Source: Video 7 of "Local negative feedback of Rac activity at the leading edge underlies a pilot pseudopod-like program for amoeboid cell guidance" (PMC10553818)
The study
The authors use blue light to recruit PI3K to the plasma membrane of HL-60 cells (opto-PI3K), producing the lipid signal PIP3 at chosen places and times. A computer tracks each cell and repositions the light. They test which features of the signal cells use to choose direction.

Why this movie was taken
It shows several migrating cells given the same light scheme: tracking without stimulation, then continuous local light at the cell's left edge, then light over the whole cell. Cells crawl under agarose and are imaged by TIRF, which shows only the region near the glass. The grey signal is Pak-PBD-mCherry, a biosensor for active Rac; darker appears to mean more signal. Coloured outlines appear to distinguish cells, probably recorded separately and overlaid, so overlaps need not be contacts. Axes are in µm; dashed lines cross at 0,0. No clock or light marker is visible in the supplied frames; frame interval and the phase at which the movie starts are not given.

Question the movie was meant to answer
How do the cells' paths and Rac signal behave as the light pattern changes?

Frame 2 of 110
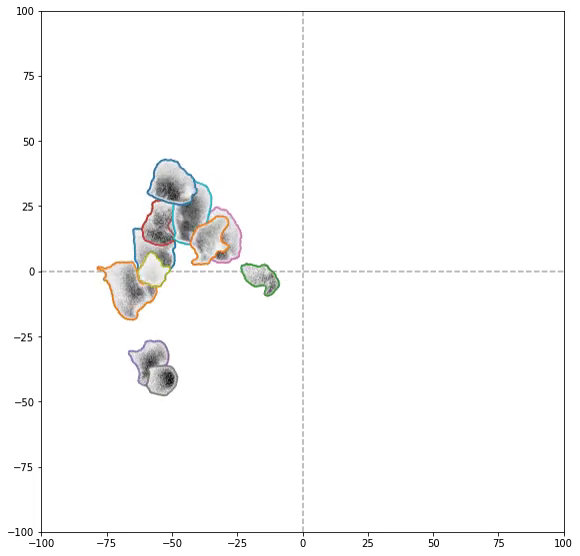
These are neutrophil-like HL-60 cells, which crawl by keeping one side protrusive and the other contractile. In neutrophils generally, PIP3 at the membrane helps recruit and activate Rac GEFs. Active Rac then drives Arp2/3-dependent actin assembly through the WAVE complex and feeds back on PIP3, while RhoA and myosin II pull in the rear. Opto-PI3K lets light enter this loop directly, bypassing chemoattractant receptors. The experiment asks whether local PIP3 at one edge steers the cell, and what the established polarity does when light then covers the whole cell and removes that spatial bias.

About eleven cells are outlined, mostly spread and irregular, as expected of cells flattened under agarose. Several are asymmetric: the uppermost cell has a broad, pale margin on one side and concentrated Pak-PBD near the opposite edge, and the cell nearest the origin has more signal in its hooked end. Those regions may hold more active Rac, but unbound sensor and closer contact with the glass could also darken them, so I would not assign fronts yet. One compact cell has a dense central patch and another is almost blank, perhaps from low sensor expression. All lie left of the origin, but with the phase and coordinate alignment unknown, a single frame cannot show whether light has moved them there.

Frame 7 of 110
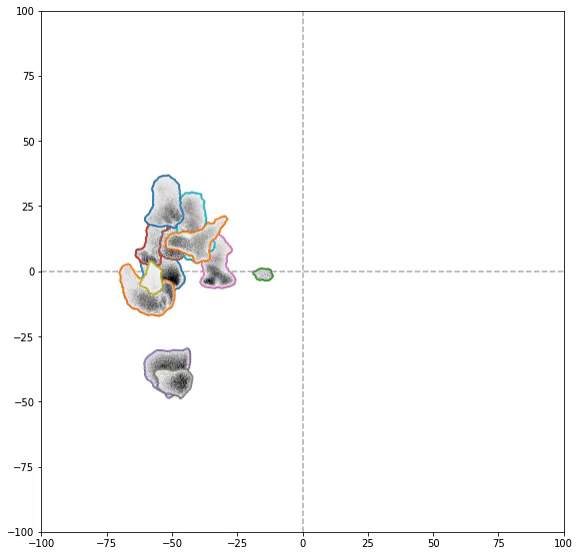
These cells are crawling persistently, each with its own polarity, and several fronts can now be assigned. The uppermost cell and the cell nearest the shrinking one advance toward negative y, spreading broad, Pak-PBD-rich leading edges while their pale rears narrow and follow. Active Rac is probably sustaining branched actin growth at these edges, with myosin contraction drawing in the rear. The lower-left cell withdraws its pointed tip as its signal-rich side extends rightward, and the lowest pair also shifts right. One central cell instead extends leftward, trailing a tapered tail. The red-outlined cell beside it seems to fork at the front, but the second lobe has its own brown outline and slides out from beneath a neighbour, so it is a separate cell and not a split Rac front.

The cell nearest the origin loses its hooked, signal-rich end and much of its footprint, so that end was not a lasting front; it may be detaching or retracting from the glass.

Headings differ, with no shared leftward turn, so the movement fits unstimulated migration better than established left-edge steering, though the phase remains unconfirmed.

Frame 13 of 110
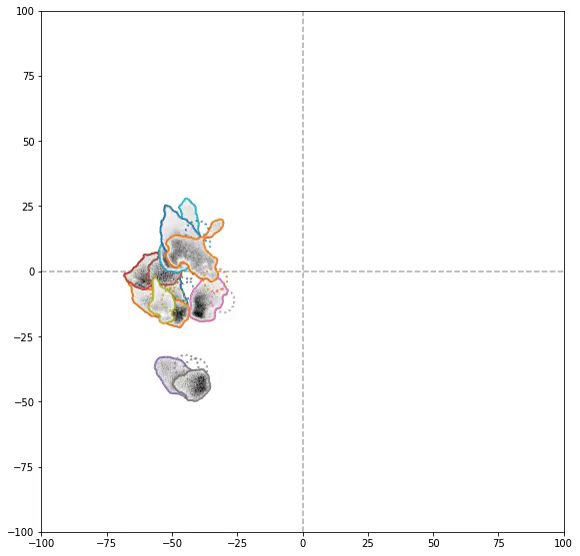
The cells keep crawling on their existing polarity as local stimulation probably begins. Dotted circles appear only late in the interval, and I take them to mark the blue light that recruits PI3K. For cells heading toward negative y they sit at positive-x edges, and for the lowest cell, heading toward positive x, at its positive-y edge. My earlier test for a shared leftward turn was therefore wrong: "left" is probably relative to each cell's heading.

No clear turn toward the light follows yet. The cell once nearest the shrinking one now concentrates Pak-PBD opposite its spot, although it was already spreading that way beforehand. Local PIP3 may need time to displace an established Rac front, but one cell proves little. The central tailed cell grew a second lobe before stimulation, with its tail thinning to a stalk, so front splitting can arise spontaneously. The shrinking cell disappears, through lost glass contact or ended tracking.

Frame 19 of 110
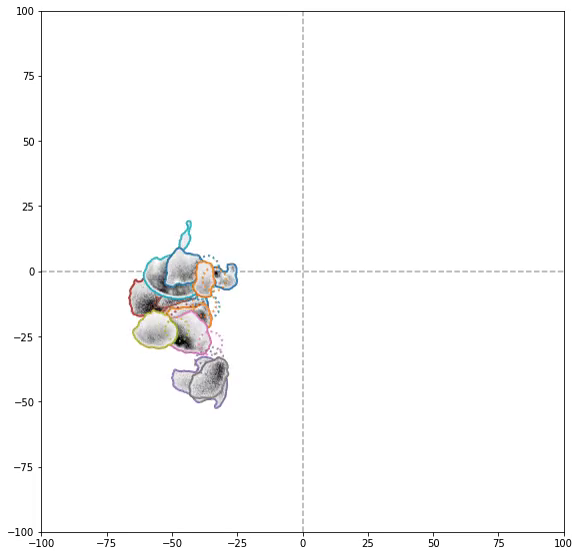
Local PIP3 now seems able to redirect some cells, while others keep their established fronts. The spots follow the moving cells, supporting their reading as tracked light. The lowest cell turns most clearly: its front, heading toward positive x, swings toward its spot at the positive-y edge, and Pak-PBD concentrates on that side. The two-lobed cell retracts its tail, then withdraws the lobe far from its spot and keeps the near one. Lit PI3K probably favoured Rac activity there, though an unstimulated cell could also resolve a split front this way, and its footprint shrinks to about half.

The cyan-outlined cell, whose rear is now the uppermost part of the group, holds its course, fanning its front as that rear thins to a strand. The cell with dense Pak-PBD opposite its spot also continues toward negative y, drifting slightly away from the light. Existing Rac activity or rear contractility may resist the new input. A blue-outlined patch beyond the two-lobed cell appears too abruptly to call a protrusion; it may be segmentation.

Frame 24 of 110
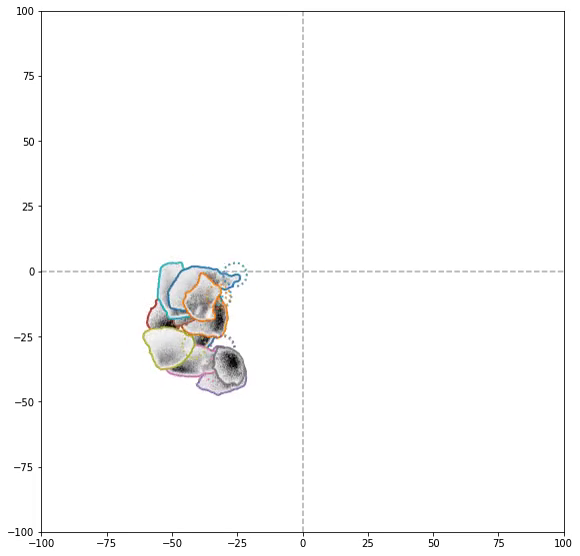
Steering is spreading across the group, mainly as gradual bias of existing fronts rather than new fronts replacing them. The cyan-outlined cell loses its rear strand, then withdraws the side of its fan away from the light while its leading margin keeps advancing. The red-outlined cell also pulls in its far side, and the pale olive-outlined cell advances obliquely toward its spot. Lit PI3K may tilt Rac activity along the front, leaving the unlit flank to retract; rear contraction alone could also trim a flank. The second orange-outlined cell, partly hidden until now, carries dense Pak-PBD on its positive-x side and pushes that margin out by about 6 µm, the clearest match here between Rac signal and direction of advance.

The cell that turned toward positive y shortens into a compact oval as its rear follows, with Pak-PBD dense near its centre. The formerly two-lobed cell re-expands, but mostly toward negative y, and the cell with Rac signal opposite its spot still resists turning.

The blue-outlined patch persists and now joins a neighbouring outline, so it was probably a real arm, not a segmentation error. It tapers beside the light without becoming the dominant front.

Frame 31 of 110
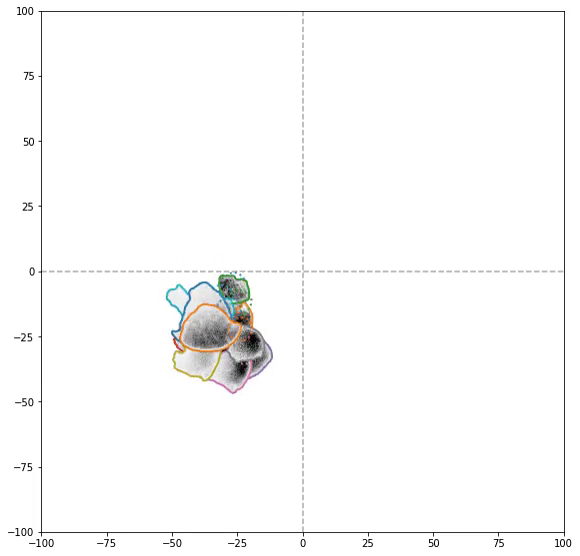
Several cells now reorient toward their lit sides, so the group shifts toward positive x without any sudden loss of polarity. The pink-outlined cell shows it best: Pak-PBD fades along its former far margin, breaks into patches, then concentrates on its positive-x side as the body follows. This fits opto-PI3K biasing Rac until a new side of the front dominates. The olive- and purple-outlined cells also shift that way, and the compact oval travels toward positive x and y.

The formerly two-lobed cell merges its uneven front into a broad fan with more uniform Pak-PBD but still advances mainly toward negative y, so stronger Rac activity need not mean a turn. The cyan-outlined cell's rear thins, then retracts quickly, probably by myosin contraction.

The blue-outlined arm withdraws despite nearby light, so lit PI3K does not guarantee lasting protrusion. Beside it, a small Pak-PBD-rich footprint appears and grows, probably a cell spreading onto the glass; its green outline suggests it is the lost one.

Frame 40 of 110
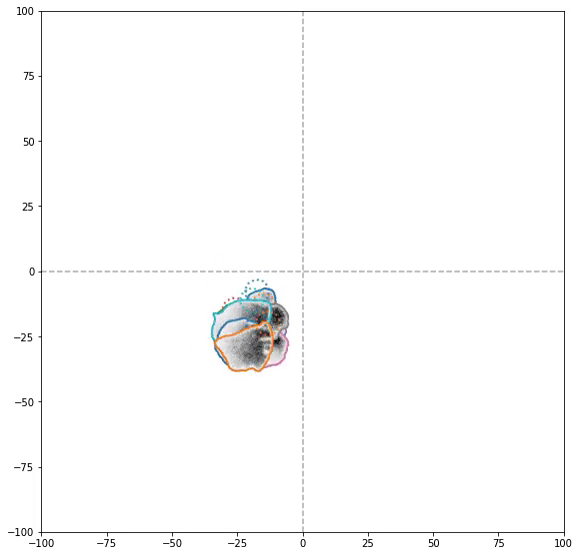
Continuous local PIP3 now carries several cells through progressive turns, and the front follows the tracked light around the cell. The orange-outlined cell, once two-lobed, first pushes on toward negative y with Pak-PBD along that margin. The signal then spreads to its lit side and the whole body moves toward positive x, so its earlier resistance looks more like delay. Opto-PI3K is probably building Rac activity on one flank until that flank leads. Pale streaks there could be ruffles or gaps in glass contact.

Two different cells share a blue outline here. One, mostly hidden, pushes a rounded front out toward positive y beside a spot. The other, lying directly beneath the orange-outlined cell, moves toward positive x with a broad pale rear. The cyan-outlined cell also moves toward positive x, its rear stretching into a strand that then snaps in, consistent with slow de-adhesion followed by myosin contraction. The grey-outlined cell curves toward positive y, and the green-outlined one toward negative x, then negative y, as far as it can be seen.

The tightening overlap near the origin probably reflects tracks aligned to a shared reference, not attraction between cells.

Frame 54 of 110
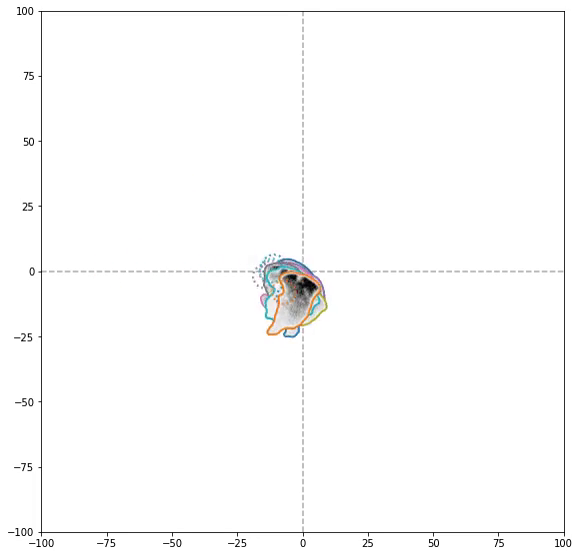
Local PIP3 keeps the cells turning left: as each front swings toward its lit flank, the tracked light is reset to the new left side, so the bias never runs out. The orange-outlined cell shows this best. Its Pak-PBD first builds on the positive-x side, then gathers at the positive-y margin, while the negative-y margin pales and narrows into a tail. Its spot shifts from the positive-y edge to the negative-x flank.

By the end, its densest Pak-PBD lies across the front and away from the spot. Opto-PI3K therefore probably tilts a self-sustaining Rac front rather than simply creating one under the light. Pale notches at that front could be ruffles or lost glass contact. The cyan-outlined cell draws its pointed rear in, probably by myosin contraction.

Most visible fronts now face positive y near the origin. That shared position and heading probably come from track alignment, perhaps to the coming light switch, but each cell's own turn is real. Spots remain localized, so I see no whole-cell stimulation yet.

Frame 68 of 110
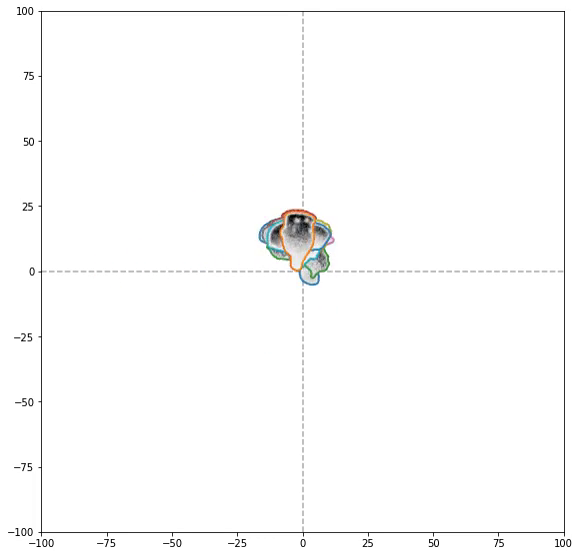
The cells stop curving and run straight just as local stimulation ends. Spots sit on their left flanks early on, then vanish as the bodies pass the origin, which supports my guess that the tracks are aligned to the light switch. Whole-cell light has probably begun, though nothing marks it directly.

If so, PI3K recruited everywhere does not erase polarity. The orange-outlined cell keeps Pak-PBD across its front and a pale rear, and advances steadily toward positive y. Its tail, angled toward negative x after the turn, swings into line behind the front, narrows to a point, then shortens, probably by myosin contraction. The pink-outlined cell's thin tail also withdraws.

Green- and blue-outlined parts trail on the positive-x side, perhaps rears still catching up. I see no clear rightward turn yet. Simple loss of spatial bias predicts straight paths; if cells sense rising PIP3, the previously unlit right flank should gain Rac and draw them rightward.

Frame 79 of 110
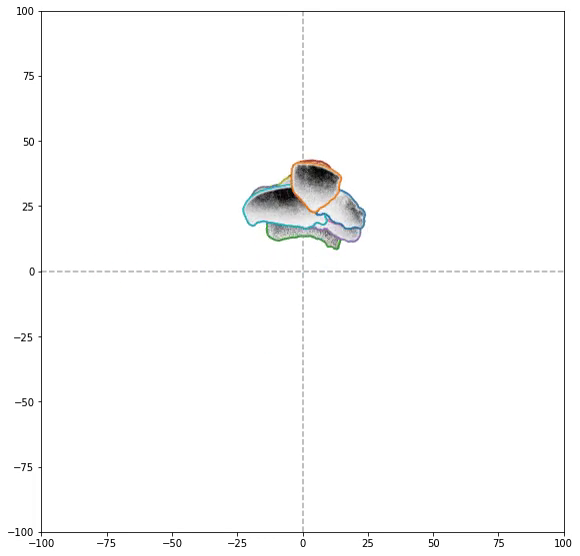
The cells now broaden their fronts while keeping a clear front and rear, as expected if light over the whole cell raises PIP3 and Rac activity along an already dominant front. The orange-outlined cell widens from a tapered wedge into a short fan, and its patchy, notched Pak-PBD becomes a smoother band as its rear shortens. The cyan-outlined cell stretches sideways into a wide crescent, with Pak-PBD along its advancing side and a pale rear. In Dictyostelium, raising Ras/Rap activity also produces fan-shaped cells, and inhibiting PI3K breaks that shape down (PMC9563996).

A rightward bias may be starting: the orange-outlined front drifts toward positive x after extending its right corner, and the blue-outlined cell at its right spreads further that way. This hints that previously unlit flanks gain Rac faster, but the cyan-outlined cell extends mainly leftward, so the group does not yet share a turn.

A trailing foot, which belongs to the second, mostly hidden blue-outlined cell, thins to a strand and then retracts quickly, confirming that it was a late-releasing rear.

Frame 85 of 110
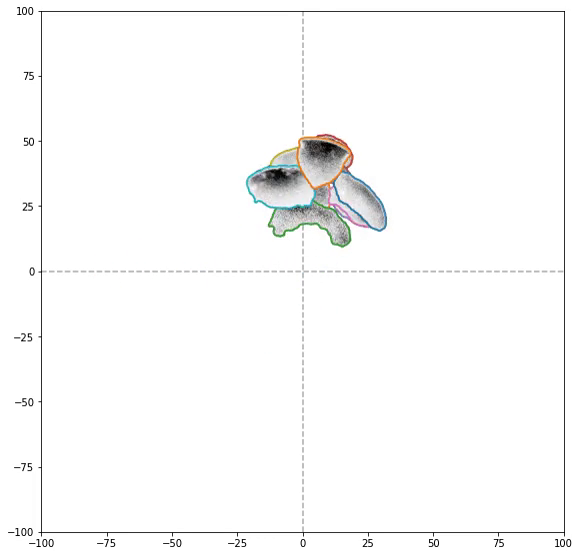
A rightward turn is now emerging in several cells, as expected if they read the rise in PIP3: whole-cell light adds little on the already lit left flank but much on the right. The blue-outlined cell shows it best. Its Pak-PBD, first densest near its far positive-x end, spreads along the margin facing positive x and y as the body stretches into an oblique crescent and moves that way with a pale rear. The orange-outlined cell keeps drifting toward positive x while advancing, and the red-outlined cell emerges beyond its right side.

The cyan-outlined cell stops spreading left, shortens sideways and moves nearly straight toward positive y; its frontal Pak-PBD becomes notched, perhaps by ruffling. The green-outlined cell arches, its right lobe broadening and shifting toward positive x with Pak-PBD inside, so that lobe may be an activated flank rather than only the lagging rear I suggested. Responses still vary, and spontaneous drift could contribute, but simple loss of bias now fits less well.

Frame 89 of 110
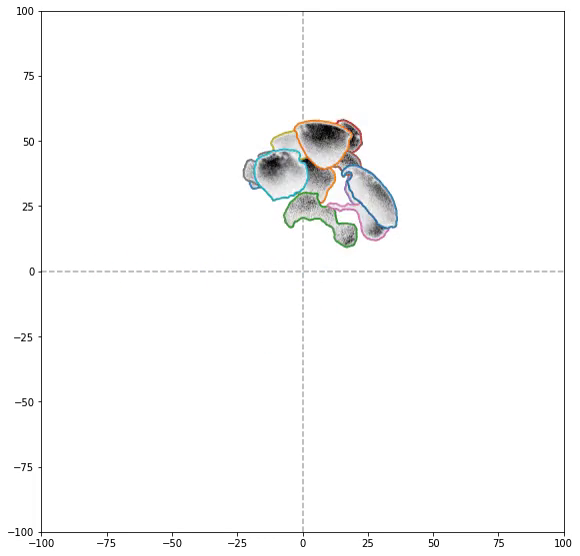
The rightward turns continue in part of the group while other cells run straight, so the response to the presumed whole-cell light remains mixed. The blue-outlined crescent keeps advancing toward positive x with Pak-PBD along its leading margin and a pale rear, its trailing corner curling into a hook. Beside it, the pink-outlined cell grows a rounded, Pak-PBD-rich lobe toward positive x and negative y as a thin strand stretches behind, suggesting that its right flank has taken over as the front. The green-outlined cell pulls in its left foot but keeps its Pak-PBD-containing right lobe, now joined by a narrow neck; that lobe advances only about 2 µm, roughly half as far as the crescent, so it may be a competing front.

The leading orange-outlined wedge keeps strong frontal Pak-PBD, but its rightward drift stops. The cyan-outlined cell withdraws both sides and becomes rounder, still moving toward positive y.

The second orange-outlined cell comes clear below the leading one with Pak-PBD at its positive-y side, and part of the second blue-outlined cell shows beside the cyan cell.

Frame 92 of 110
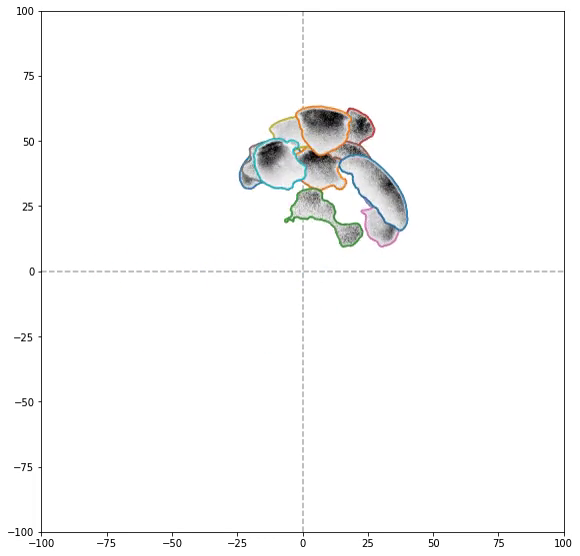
The rightward-turned cells now consolidate their new polarity as old rears let go. The pink-outlined cell's trailing strand collapses almost at once to a stub, probably through de-adhesion and myosin contraction, leaving its Pak-PBD-rich lobe to edge on toward positive x and negative y. That supports the lobe as the winning front. The blue-outlined crescent reabsorbs its hooked corner and lengthens. Its Pak-PBD, spread through the middle before, gathers along the positive-x margin, as if Rac were focusing on the new leading edge. The red-outlined cell also moves toward positive x and y with dense Pak-PBD.

The leading orange-outlined wedge and the cyan-outlined cell still run nearly straight toward positive y, drawing in pale rears, and a partly hidden blue-outlined cell extends toward negative x. The green-outlined cell's left foot thins to a small tip. Its right lobe advances about 2 µm, still slower than the crescent, and keeps its neck, so its competing front remains unresolved. The presumed whole-cell light therefore does not turn every cell.

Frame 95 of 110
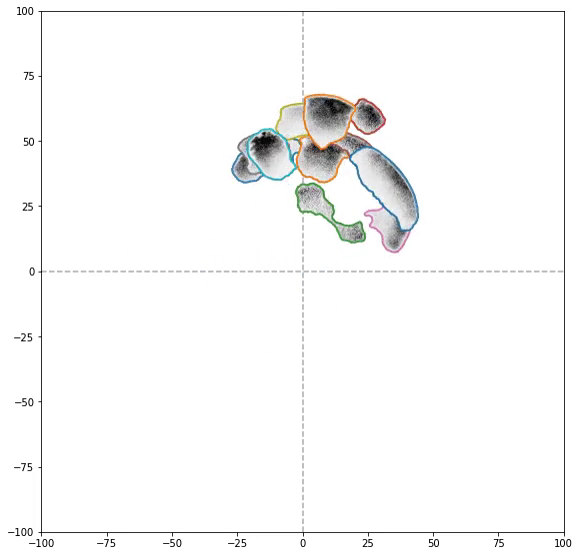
The rightward-turned cells hold their new polarity while others settle on different headings, so Rac activity stays confined to one side even if PI3K is being recruited everywhere. The blue-outlined crescent keeps its length as it advances toward positive x and y, with Pak-PBD in a band behind its leading margin and a pale rear. The red- and pink-outlined cells also continue on their turned courses.

The leading orange-outlined wedge resumes a slight drift toward positive x as its whole front advances, so my "nearly straight" was premature. The cyan-outlined cell goes the other way: it withdraws its ragged right corner, gathers dense, speckled Pak-PBD at its front and veers toward negative x, opposite to what a right-flank rise in PIP3 predicts.

The green-outlined cell loses its left foot, yet its neck narrows and lengthens between two Pak-PBD-containing lobes. That fits a stalemate between competing fronts, with shared membrane tension or contractility perhaps restraining both.

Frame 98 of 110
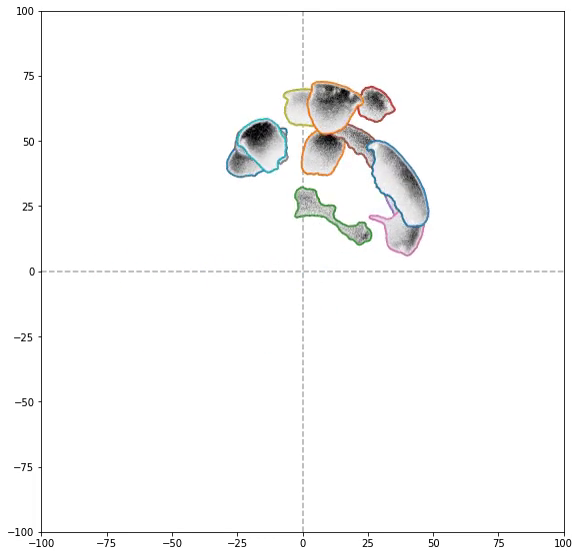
The turned cells are now refining their fronts and trimming their rears, so polarity persists under the presumed whole-cell light. The pink-outlined cell broadens and swings more squarely toward positive x: its Pak-PBD moves from the tip of the lobe to the positive-x margin, while its forked rear resolves into one thin strand. The blue-outlined crescent advances the same way, drawing in its upper corner, with a ragged, pale rear probably being pulled off the glass by myosin.

The leading orange-outlined wedge extends its right corner as pale notches, perhaps ruffles, break up its frontal Pak-PBD. The cyan-outlined cell still veers toward negative x; its speckled Pak-PBD smooths into a dense cap as its rear tapers.

The green-outlined cell's stalemate may be tipping: its right lobe, which already holds the denser Pak-PBD, resumes its advance toward positive x by about 2 µm as the neck narrows. The left lobe stays spread with its fainter signal little changed, so neither front has won.

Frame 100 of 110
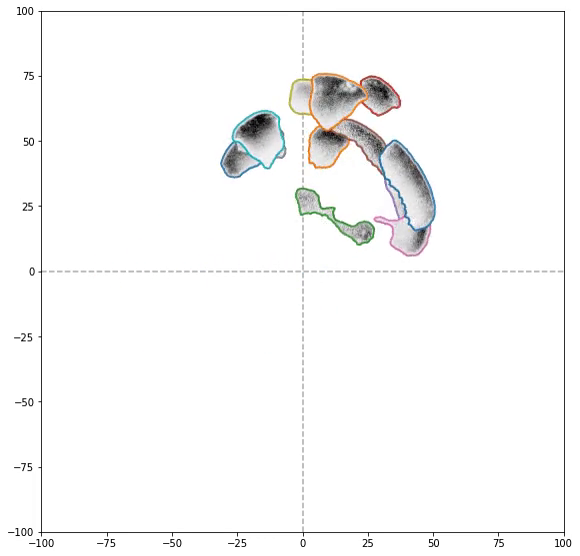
The green-outlined cell's stalemate tips further toward the right: its right lobe swells and rounds while keeping dense Pak-PBD, and the neck thins as the fainter left lobe shrinks slightly. Rac activity on the right probably now sustains more protrusion, but the left lobe still holds its place, so the rear has not yet released.

The wider group keeps its rightward bias. Both orange-outlined cells move toward positive x and y as their rears draw in. The leading one tapers to a point behind, and its frontal Pak-PBD thins and breaks around a pale patch near the right corner, perhaps a ruffle or lost glass contact. That corner still advances, so the loss of signal there need not mean a loss of drive. The blue-outlined crescent absorbs its upper hook, and the pink-outlined cell advances with its thin strand still attached.

The cyan-outlined cell still heads toward negative x as well as positive y, but its leftward veer eases by the end of the interval as its rear tapers.

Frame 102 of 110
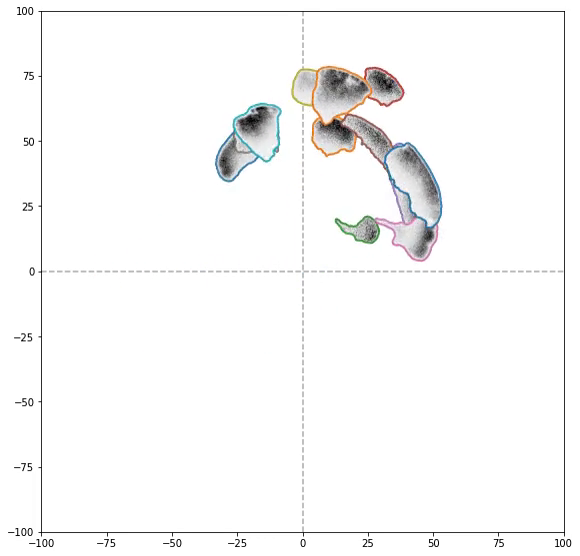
The green-outlined cell's right lobe now stands alone as its apparent front, but how the left lobe was lost is uncertain. The neck first thins to a thread while both lobes stay spread. Then the left lobe disappears in a single step, leaving a pointed tail where the neck was narrowest. Sudden de-adhesion with myosin contraction could do this, as in the earlier rear collapses. However, the right lobe does not swell to match the lost area or speed up, so the left may instead have dropped out of the tracked outline once the link became too thin. The right lobe darkens in Pak-PBD on its positive-x side and keeps the same modest pace that way.

Elsewhere polarity sharpens. The pink-outlined cell concentrates Pak-PBD along its positive-x margin, and the lower orange-outlined cell builds a denser front as its rear shortens. The blue-outlined crescent continues its rightward course, but the other blue-outlined cell, beside the cyan one, lengthens toward negative x and y with Pak-PBD in its rounded end, so leftward headings persist too.

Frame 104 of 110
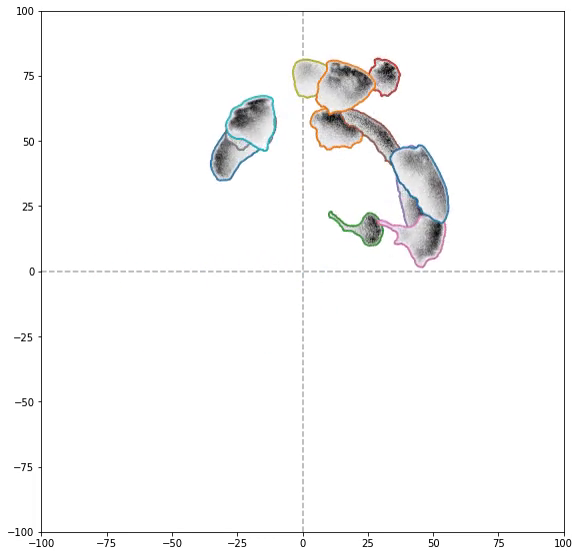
The green-outlined cell probably never lost its left side outright. Its tail first shortens slightly, then reappears longer and thinner, with a small knob at its end, reaching back toward where the left lobe had been. A retracting rear would not readily do that, so a thin tether that fell below what the outline could follow looks more likely, although the left lobe itself is still not visible. Meanwhile the right lobe rounds and its Pak-PBD darkens, most on the positive-x half. That edge gains about 1.5 µm, slower than the crescent but no slower than before, so the tether does not stop it.

The pink-outlined cell completes its turn: its Pak-PBD spreads into a broad band along the positive-x margin, which advances while the thin strand stays attached. The blue-outlined crescent also advances that way, though its frontal Pak-PBD becomes more diffuse.

The cyan-outlined cell resumes its veer toward negative x, with clumped Pak-PBD along that flank as its tapered rear pulls in, so its straightening was brief. The red-outlined cell pulls back its positive-x tip by about 1 µm while moving toward positive y, too small a retreat to say that its rightward turn is lost.

